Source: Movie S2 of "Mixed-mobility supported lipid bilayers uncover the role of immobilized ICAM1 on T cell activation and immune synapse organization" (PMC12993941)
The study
The authors place human CD8+ T cells, isolated from blood and briefly activated with anti-CD3/CD28 beads, on glass-supported lipid bilayers that present an anti-TCR Fab and the adhesion ligand ICAM1. The Fab can always diffuse laterally. ICAM1 is either free to diffuse ("mobile" bilayer, His-tagged ICAM1 extracellular domain) or held in place ("mixed-mobility" bilayer, full-length transmembrane ICAM1). They test what ICAM1 mobility does to the contact the T cell forms.

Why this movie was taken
To follow the actin cytoskeleton live in the contact with each bilayer. Cells were electroporated with Lifeact-mCitrine mRNA, which labels F-actin (yellow). TIRF microscopy shows only the thin layer next to the bilayer. Left: a cell on a mobile bilayer. Right: a cell on a mixed-mobility bilayer. The anti-TCR Fab is not shown. One frame every 3 s; printed clock 0 to 177 s; how long the cells had been in contact at 0 s is not stated. Scale bar 5 µm.

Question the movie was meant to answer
How is F-actin arranged in the contact, how does it move over time, and does this differ between the two bilayers?

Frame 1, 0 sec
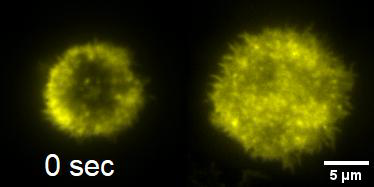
A CD8+ T cell that binds antigen-like ligand through its TCR spreads and builds an immune synapse, and the F-actin reported here by Lifeact is its engine. In synapses studied elsewhere, Arp2/3-driven polymerization at the rim pushes the membrane outward, while the network flows inward, with myosin II arcs helping further in. That flow drags TCR clusters toward the centre and pulls on the integrin LFA-1, whose grip on ICAM1 strengthens under load. ICAM1 that diffuses slides along and resists little; ICAM1 held in place can push back, so the experiment asks how the actin network responds to that resistance.

Both cells have already formed broad contacts. On mobile ICAM1, the cell has organized a classic peripheral actin ring, thicker on one flank, around a centre depleted of F-actin except for a few faint puncta; its contact is about 10–11 µm across. On mixed-mobility ICAM1, the cell has spread to about 15 µm and keeps F-actin throughout the contact, with scattered bright foci, only patchy thinning and many fine spikes at its edge. Firmer LFA-1 anchorage probably supports this wider, filled network, but cell size or contact age could contribute, and one frame cannot show flow.

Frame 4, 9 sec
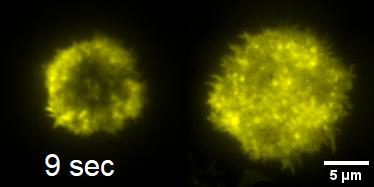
The T cell on mobile ICAM1 rebuilds its actin ring while the ring's network flows steadily toward the centre. F-actin patches travel inward at about 45 nm/s on every side, the retrograde flow known from other synapses, and the F-actin-poor centre lies beyond it. The thick flank seen at 0 s breaks into clumps, F-actin builds up further along the same side and on the opposite flank, and a few short spikes, probably bundled filaments, jut from the edge. One margin advances by about half a micrometre as the other side draws in slightly less, so the contact shifts with little change in size. The ring is probably a steady state: assembly near the edge replaces network that flows in and comes apart at the ring's inner border.

On mixed-mobility ICAM1, the cell holds its outline and most of its edge spikes, and its network shows almost no net inward flow, under 5 nm/s. A patch near one edge grows brighter and foci sharpen near the centre. Such foci form at TCR microclusters in other T cells (PMC4355629), but the Fab is not shown here. In primary human CD4+ T cells, ICAM1 slows actin flow more when it is immobile (PMC5778112), so LFA-1 anchorage probably causes the near-arrest, although it is not seen directly.

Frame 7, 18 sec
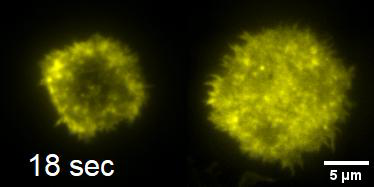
The T cell on mobile ICAM1 moves its margin more strongly while its ring network keeps flowing inward at about 45 nm/s. One stretch of the flank retreats by about a micrometre within 9 s, while the lobe beside it advances by roughly 0.4 µm, the corner at the flank's other end pushes out by about 0.6 µm, and part of the opposite side draws in, turning the contact angular. F-actin thins along the retreating stretch and concentrates at the advancing corner, as expected if local assembly outruns the flow there and falls behind it elsewhere. The retreat is faster than the flow, so membrane tension or myosin probably helps pull the edge back. A spike keeps its tip in place as the membrane beside it withdraws, so it is probably an adhesive filament bundle. The ring still surrounds an F-actin-poor centre.

On mixed-mobility ICAM1, the cell keeps its outline and spiky edge while the bright patch near its margin fades, so its network turns over without net flow and without the edge moving. That contrast fits stronger LFA-1 anchorage, though contact age remains an alternative.

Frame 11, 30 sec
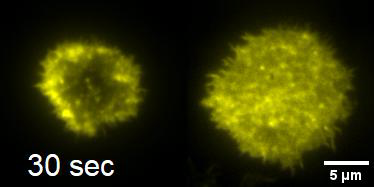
The T cell on mobile ICAM1 keeps redistributing F-actin assembly around its ring as the network flows inward at roughly 25–30 nm/s, slower than before. The build-up at the advancing corner broadens, then extends along the flank that had retreated. It forms a nearly continuous band by 24–27 s and breaks into clumps again by 30 s. This could be a lateral wave of Arp2/3 activity or successive local bursts. The corner gains roughly 0.7 µm, but the adjoining and far margins lose 0.5–0.8 µm, so the contact narrows slightly. The spike brightens at its base, then disappears by 24 s, so any adhesion it had was brief. A bright bundle now points inward from the opposite flank, carried in with the flow, while the centre keeps its F-actin-poor state and small puncta.

On mixed-mobility ICAM1, the cell advances only one corner, by about 0.3 µm, while its interior patches rearrange. One bright focus holds its place for the full 12 s, as expected of a network without net inward flow. It could be anchored, perhaps through LFA-1, while the surrounding network turns over.

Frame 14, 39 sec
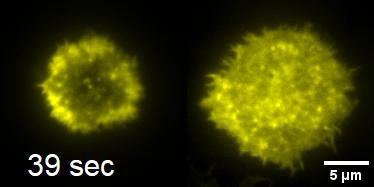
The T cell on mobile ICAM1 reverses part of its earlier shape change, showing that its margin alternates between protrusion and retraction. The flank that withdrew around 18 s bulges back out by about half a micrometre, crowded with bright F-actin clumps. On the other side of the pointed corner, the neighbouring margin draws in by up to 0.7 µm while a stretch further round advances by about as much; the corner itself pulls back. On the far side, F-actin brightens from 33 s into a continuous band, rounding and evening the ring. Assembly has probably moved to new sectors as older ones lost it. The inward bundle shrinks to a punctum at its tip, which moves several tenths of a micrometre further in with the ring's retrograde flow. The paired central puncta barely move, so flow does not reach them.

On mixed-mobility ICAM1, the cell holds its outline, apart from slightly lengthened spikes, as its interior F-actin becomes more punctate. New local nucleation, perhaps at TCR or LFA-1 contacts, could produce these foci, although a slight focus change would look similar. The persistent focus still has not travelled inward.

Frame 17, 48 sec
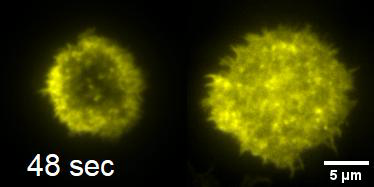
The T cell on mobile ICAM1 spreads on several sides at once and closes its actin ring into a more even, continuous band, while the ring network still flows inward at about 40 nm/s. The flank beside the former straight band pushes out by roughly 1.2 µm as that band broadens into a wide F-actin belt. The indented shoulder opposite fills in, and a lobe next to it advances by about half a micrometre. Meanwhile the pointed corner withdraws slightly, leaving a thin spike, while F-actin concentrates just behind it. Bright actin at a retreating edge means abundance alone does not predict protrusion: the patch could be contracting, or its polymerization could fall behind rearward slippage on weakly resisting ICAM1, which the flow makes plausible. In the centre, inside the flowing zone, one punctum brightens in place while its neighbours barely move, favouring local assembly over delivery by flow.

On mixed-mobility ICAM1, the cell keeps its outline and spikes while many interior foci merge into broader patches and F-actin builds near one edge. A bright focus toward the opposite edge stays put, again without inward transport.

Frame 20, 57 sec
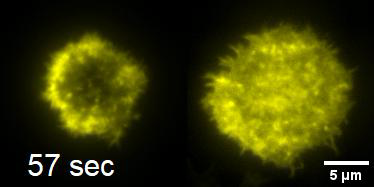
The T cell on mobile ICAM1 loses the even ring it had just closed, polarizing F-actin toward one flank. Near the pointed corner, the clumps join into a long, bright arc, while F-actin thins across much of the opposite flank. In one sector there, the thinning is already clear by 51 s, and the margin withdraws by up to about a micrometre over the next 6 s, leaving an isolated spot and a spiky tail that are probably membrane still attached. That order supports loss of actin support permitting retraction, though contraction may help. Between two retreating stretches, a lobe holds a broad actin patch and keeps its reach. The central punctum that had brightened fades nearly in place, consistent with brief local assembly.

On mixed-mobility ICAM1, the cell keeps its outline and spikes as interior foci give way to a smoother, faintly streaked network; the focus toward the far edge fades without clear inward travel. Disassembly of foci would explain this, but slight defocus could too.

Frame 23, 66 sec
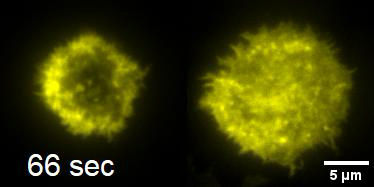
The T cell on mobile ICAM1 turns its F-actin-rich flank into a protruding one while refilling the sector it had just thinned. The long arc broadens, gathers into a very bright clump by 63 s, and its margin moves out by 0.6–0.9 µm. Beside the pointed corner, F-actin extends into the depleted sector, and the spiky tail there shortens by 66 s. The opposite lobe, which had kept its reach, now withdraws as its actin patch breaks up, leaving a narrow spike. This again fits shifting local assembly within a persistent ring. A spot in the dissolving patch on the lobe side slides inward with the ring's retrograde flow, which runs at about 30 nm/s. Two central puncta instead brighten in place, so local nucleation explains them better than inward delivery.

On mixed-mobility ICAM1, the cell advances one corner only slightly and keeps its spikes. Sharp foci return within the smoother network, one brightening without travelling, while the band beside that corner thins. Turnover therefore continues behind a nearly fixed edge.

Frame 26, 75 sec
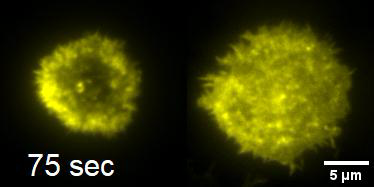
The T cell on mobile ICAM1 assembles a discrete F-actin ring in its otherwise actin-poor centre. The faint punctum seen at 66 s becomes a ring about 1 µm across within 3 s, peaks at 72 s, then narrows and dims by 75 s, all without moving. This supports local assembly over delivery by flow. The hollow core suggests actin around a membrane structure, perhaps a small podosome-like protrusion or an actin-coated vesicle being internalized or secreted; Lifeact alone cannot separate these. Meanwhile, the F-actin-rich flank advances another half micrometre, and its arc tightens along the adjoining straight edge, which draws in slightly. The opposite lobe's spike is gone by 72 s as the margin beside it fills out, so the contact becomes rounder.

On mixed-mobility ICAM1, the cell keeps its outline and spikes. A bright band behind one edge dims while foci sharpen near the centre; one focus nearer the margin stays put. The network again turns over without clear inward transport.

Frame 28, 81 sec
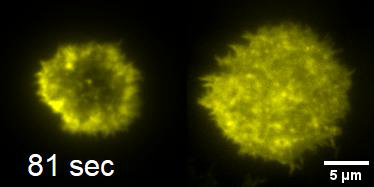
The T cell on mobile ICAM1 dismantles its small central actin ring and reshapes its margin. The ring fades where it stood, nearly gone by 78 s, while a separate nearby punctum brightens in place. Such brief, stationary assembly is less expected of a long-lived podosome-like protrusion, but does not exclude a transient one or a vesicle event. On the outer flank, the long F-actin arc breaks up and concentrates into an intense clump beside a new shallow notch, suggesting local contraction or slippage of poorly anchored actin. Another sector withdraws by about a micrometre, mostly within the first 3 s, so the cell loses some of its recent roundness. Nearby, a bright patch dims as a spot about a micrometre further in intensifies from a faint precursor, favouring local assembly over transport.

On mixed-mobility ICAM1, the cell keeps its outline and spikes while several foci soften and a patch persists near one edge. The network again turns over behind a stable margin.

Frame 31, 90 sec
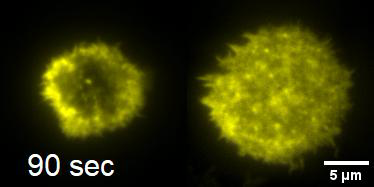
The T cell on mobile ICAM1 disperses its intense F-actin clump and compacts the actin of that flank into a thick arc. The clump holds to 84 s, gives way to a string of smaller patches by 87 s, and these join into a dense band by 90 s. As the band consolidates, its upper part draws in by about half a micrometre, so dense actin again accompanies retreat, probably through contraction or slippage; the ring network is flowing inward at about 40 nm/s. Meanwhile the neighbouring corner pushes out by roughly 0.4 µm, mostly by 87 s, and the opposite margin gains about 0.8 µm, so the contact shifts rather than collapses. The central punctum brightens in place, outlasting the earlier ring, and a fine strand, possibly a bundle, now reaches inward from the ring.

On mixed-mobility ICAM1, the cell keeps its outline and spikes while well-separated foci sharpen across the interior. Two of them stay put from 84 to 90 s as F-actin builds behind one edge, again favouring local assembly over inward transport, although focus could add to the sharpening.

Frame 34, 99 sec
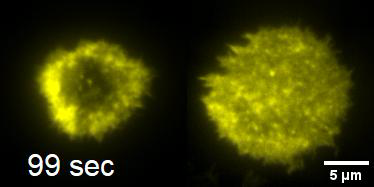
The T cell on mobile ICAM1 widens its contact by protruding on opposite sides, one rich in F-actin and the other sparser. The thick arc splits into two dense blocks that broaden by 96 s, one extending along the flank to the neighbouring corner, while its margin advances by about 0.6 µm. Dense actin that accompanied retreat by 90 s now accompanies advance, while the ring's inward flow hardly changes, so the rate of assembly at the edge, rather than the flow, probably decides the direction. The opposite flank gains about 0.8 µm. A notch opens beside it by 93 s and then partly fills, as F-actin concentrates just behind that edge. The inward strand disappears by 93 s. The main central punctum dims in place and a fainter neighbour becomes clearer, again without inward delivery.

On mixed-mobility ICAM1, the cell keeps its outline and spikes while several foci soften and the build-up behind one edge fades. One interior focus brightens sharply at 99 s, close to where a weaker one stood at 90 s, which favours local assembly. Since its neighbours do not all sharpen with it, focus alone is unlikely to explain it.

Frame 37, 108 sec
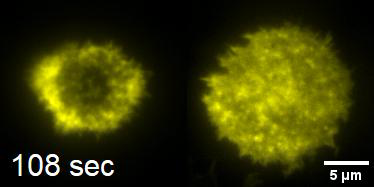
The T cell on mobile ICAM1 shifts its contact toward its F-actin-rich flank instead of widening on both sides. Near the upper end of the thick arc, the flank advances steadily by about 0.8 µm, and its densest blocks spread into a dimmer, more even band. The opposite flank and the adjoining lower edge each draw in by roughly half a micrometre. Assembly on one side and retraction on the other could begin a polarized displacement, but this cell has reversed such moves before. F-actin gathers into a patch behind the retreating flank, and a spike left jutting there shortens by 108 s. The ring network keeps flowing inward on all sides, while the actin-poor centre stays put, so the ring is not carried along as a rigid unit; its main punctum fades in place.

On mixed-mobility ICAM1, the cell keeps its outline and spikes. The sharp focus of 99 s persists to 102 s and then fades without travelling, while broader F-actin patches brighten near the centre. Its disappearance fits local disassembly, though softer neighbouring foci mean slight defocus may contribute.

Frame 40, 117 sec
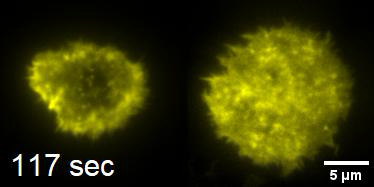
The T cell on mobile ICAM1 dismantles its thick F-actin arc and spreads again on several sides, which weakens the idea that it was starting a polarized displacement. F-actin first gathers into an intense clump low on that flank by 111–114 s. By 117 s the clump has shrunk to a short, branched strand pointing inward from a notch, and the rest of the arc is a narrow rim with the F-actin-poor zone widened behind it. Contraction or slippage at the notch, with disassembly behind the rim and continuing inward flow, would explain this. The shoulder above gains about 0.6 µm and the lower margin up to as much. Several central puncta become distinct without clear travel; local assembly or slightly better focus could explain them.

On mixed-mobility ICAM1, the cell keeps its outline, with some spikes sharper. Foci soften into broader patches, and a small F-actin-poor gap opens inside the network by 114 s and persists, so the filled network can thin locally without its margin moving.

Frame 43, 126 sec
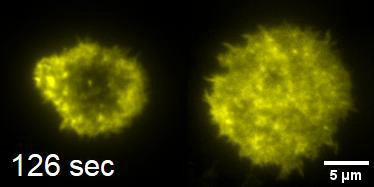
The T cell on mobile ICAM1 pulls in its notched flank and rebuilds the actin behind it as a broad, clumped band. The strand at the notch shrinks to a small spot at the margin by 120 s and is gone by 123 s. The margin there withdraws by roughly 0.6 µm and straightens, leaving a short spike lower down. Foci then multiply along the flank and some way inside it, one becoming intense by 126 s. The ring's inward flow is brisk, about 50 nm/s, and some of these foci ride it, so flow and contraction may gather existing filaments as the edge retreats, though new nucleation could also contribute. The shoulder gained by 117 s is partly lost, leaving a narrower lobe. In the centre, beyond the flow, the puncta dwindle to one that brightens almost in place.

On mixed-mobility ICAM1, the cell keeps its outline and spikes as F-actin builds behind one edge and a central patch fades. The small gap persists and widens slightly, so local thinning can last several seconds without destabilizing the margin.

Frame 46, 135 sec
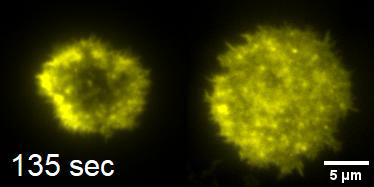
The T cell on mobile ICAM1 packs its scattered F-actin clumps into a dense band along the margin of its retreating flank. The straight lower stretch brightens first, by 129 s. Then the tip of the lobe withdraws by about 0.6 µm while the recess above it fills out by as much, leaving a pointed corner. By 135 s intense blocks line this flank, and the short lower spike is gone as the edge fills in around it. The bright clump inside the lobe ends up at the corner, so assembly probably shifted outward there even though the ring network as a whole still flows inward at about 35 nm/s. Contraction plus fresh edge assembly would explain the compaction. A focus at the ring's inner border creeps inward only slightly and the central punctum dims in place, while the opposite flank's band loosens as its margin advances slightly.

On mixed-mobility ICAM1, the cell keeps its outline and spikes. F-actin condenses into an intense focus behind one edge and other foci sharpen, one without moving, while the interior gap partly refills: local turnover behind a fixed margin, although focus may contribute.

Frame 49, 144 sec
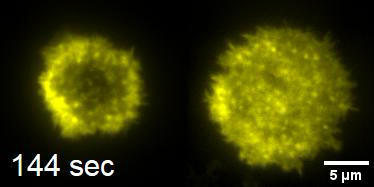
The T cell on mobile ICAM1 rounds its contact again by protruding on both sides of its pointed corner and drawing in the opposite flank. F-actin first concentrates above the corner by 138 s, then spreads into a broader, dimmer band as the margin there advances by roughly 0.8 µm. The margin below the corner gains up to 0.7 µm, while the corner itself draws in slightly. Dense actin thus precedes protrusion here, plausibly as newly assembled network expands outward faster than it flows in. The opposite flank withdraws by roughly 0.7 µm, leaving a spike at its shoulder, while its loose F-actin forms first a patch and then a narrow, nearly continuous band. Contraction may gather those filaments, though fresh edge assembly could contribute. Foci along the ring's inner border fade as they drift a few tenths of a micrometre inward, so network is lost where the flow ends, leaving a more even ring around the F-actin-poor centre.

On mixed-mobility ICAM1, the cell keeps its outline and most spikes. The intense focus behind one edge spreads along the margin by 138 s, and this band persists without pushing the edge outward. Elsewhere, a focus near the opposite margin stays put while others fade or brighten, so turnover remains local.

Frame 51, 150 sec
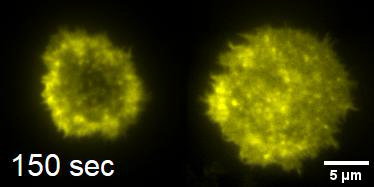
The T cell on mobile ICAM1 dismantles its dense flank band and spreads elsewhere, so its ring becomes more even. The band thins by 147 s and is a narrow row of clumps by 150 s, as part of the margin beside it draws in by about 0.4 µm. Meanwhile the upper margin and a lobe on the lower edge each advance by roughly 0.6 µm, with only moderate F-actin behind them. Redistributed assembly probably explains this, and again the amount of F-actin alone does not predict protrusion. The ring network flows inward at about 50 nm/s on every side. A focus at the ring's inner border broadens by 147 s and then nearly holds its place, while its neighbour fades as it moves about 0.3 µm toward the centre, so flow slows and the network comes apart where the ring ends.

On mixed-mobility ICAM1, the cell keeps its broad outline and the F-actin band behind one edge, where spikes lengthen slightly. A focus sharpens just inside this band by 147 s and stays put. Patches nearer the centre brighten while other foci soften, so local turnover continues behind a nearly fixed margin.

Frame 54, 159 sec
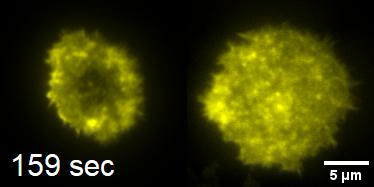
The T cell on mobile ICAM1 draws in the flank whose dense F-actin band it had dismantled and extends part of its lower margin. The flank withdraws by roughly half to just over one micrometre, most at its lower corner, leaving a thin, spiky rim. That is faster than the ring's inward flow of about 40 nm/s, so contraction or loss of attachment probably adds to halted assembly. A bright edge spot keeps its place as adjoining membrane retreats, so it is probably a brief adhesion. Behind the extending lower margin, a focus intensifies nearly in place, favouring local assembly or gathering of filaments. Near the upper margin, an F-actin patch compacts and shifts inward by about a micrometre while the edge ahead stays put, a particularly clear case of the flow, although loss of its outer part may exaggerate it. The central punctum brightens by 156 s and dims without moving.

On mixed-mobility ICAM1, the cell's F-actin-rich edge now advances slightly, by up to 0.4 µm, while the focus inside it fades and a central patch brightens. Elsewhere its outline and spikes hold, so turnover still mostly proceeds without margin movement.

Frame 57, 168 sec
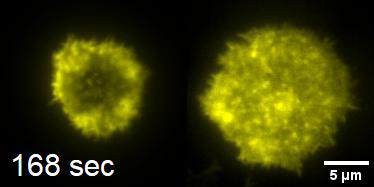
The T cell on mobile ICAM1 contracts its contact from several sides, shifts toward the opposite flank and gathers its F-actin into a more compact ring. The upper, lower and formerly spiky flank margins each draw in by roughly half to nearly one micrometre, while the opposite flank gains 0.3–0.8 µm in its upper part. At the upper margin, withdrawal by 162 s leaves an isolated spot, probably membrane briefly still attached, which is gone by 168 s. F-actin builds up where the rim had thinned, and the lower focus spreads into a broad patch and dims. The ring network flows inward at about 50 nm/s, so assembly that lags behind this flow could shrink the contact, with myosin-driven contraction helping and sliding ICAM1 offering little resistance. On the opposite flank, a narrow radial gap at 162 s largely closes. Several faint puncta appear in the centre with no sign of inward delivery.

On mixed-mobility ICAM1, the cell keeps its outline and spikes. A round focus intensifies just behind the F-actin-rich edge by 168 s as the patch around it fades, and F-actin builds modestly along the lower margin, so redistribution again occurs without contraction of the contact.

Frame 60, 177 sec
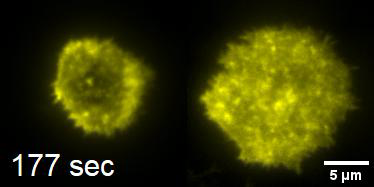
The T cell on mobile ICAM1 shifts its contact once more instead of contracting further, and its inward flow slows to about 25 nm/s. One corner pushes out by about half a micrometre by 174 s, and F-actin then consolidates into a long band behind it. The opposite flank thins to a narrow rim and its upper part draws in by roughly 0.7 µm, while a bright, spiky edge spot lower down holds, probably as a brief adhesion. A lower clump strengthens to 174 s, then breaks into separate foci. The central punctum brightens without travelling, again favouring local assembly.

On mixed-mobility ICAM1, the cell loses the intense focus behind its F-actin-rich edge almost in place, and the margin below draws in slightly, sharpening a bright corner. The central patch persists.

Over three minutes, the first cell keeps a restless ring whose network flows inward at roughly 40 nm/s and ends at an actin-poor centre; the second keeps a wider, filled network that turns over with no net inward flow behind a mostly steady edge. Firmer LFA-1 anchorage would explain both differences, but one cell per bilayer cannot establish it.

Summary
A T cell engaging TCR ligand builds its synapse with F-actin: assembly pushes the rim outward, flow and myosin pull inward, and LFA-1 bound to ICAM1 can resist. On mobile ICAM1, the cell kept a peripheral ring around an F-actin-poor centre for all 177 s, its contact staying near 11–12 µm. The ring's network flowed toward the centre on all sides throughout, at roughly 40 nm/s (about 25–55 in single intervals), and the flow ended about 2 µm from the centre. Assembly must therefore keep renewing the ring: dense arcs formed and broke up within seconds, and margins moved by 0.3–1.2 µm, often reversing. On mixed-mobility ICAM1, the cell kept a wider contact, spreading slowly from about 15.0 to 15.7 µm, filled with F-actin and fringed by spikes. Its foci and patches changed within seconds and a gap opened at 114 s and partly refilled by 135 s, yet its network showed no net inward flow (under 5 nm/s overall) and most of its margin barely moved. Immobile ICAM1 probably lets LFA-1 bear load, stopping the flow and holding the network spread.

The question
The movie answers it for one cell per bilayer. Arrangement differs: a ring with a depleted centre on mobile ICAM1, and a filled, spiky network on mixed-mobility ICAM1. Movement differs too: sustained retrograde flow in the first (patches travel inward by about a micrometre, for example at 24–45, 108–141 and 150–156 s) and stationary turnover in the second. Over 9 s, the first cell's margin moves about three times as much. This matches primary human CD4+ T cells, where ICAM1 slows actin flow more when immobile (PMC5778112). In the companion Movie S1, the cell on the mixed-mobility bilayer first makes a ring and fills it about two minutes after contact begins, while its Fab clusters stay scattered; on the mobile bilayer the Fab gathers centrally. The filled network may thus be a later stage, so unknown contact age, as well as unseen LFA-1, leaves the cause untested here.

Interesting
On mobile ICAM1, edges retreat by up to a micrometre in 9 s (75–81, 150–159 s), faster than the flow, and dense F-actin accompanies retreat by 90 s but advance by 99 s at similar flow speed. Assembly rate at the edge, with bursts of contraction, may set its direction. I am sure of the flow and moderately confident of the reading; speckle imaging with Arp2/3 or myosin inhibition would test it.

On mobile ICAM1, a central punctum brightens and fades at nearly the same site (0, 90, 129, 177 s), inside the zone the flow does not reach, and a ring about 1 µm across appears nearby at 69–75 s. This could mark recurrent nucleation, endocytosis or secretion. I am fairly sure of the recurrence, unsure of its meaning. Imaging Lifeact with Arp2/3, clathrin or a granule marker would test it.

On mixed-mobility ICAM1, foci turn over nearly in place and edge spikes last while the network changes. Both may sit at anchored LFA-1 or at TCR clusters; in other primary T cells, foci lie at TCR clusters more than at ICAM1 (PMC4355629). Turnover is fairly certain, though focus contributes; the link is a guess. Co-imaging LFA-1, talin and Fab, and blocking LFA-1, would test it.

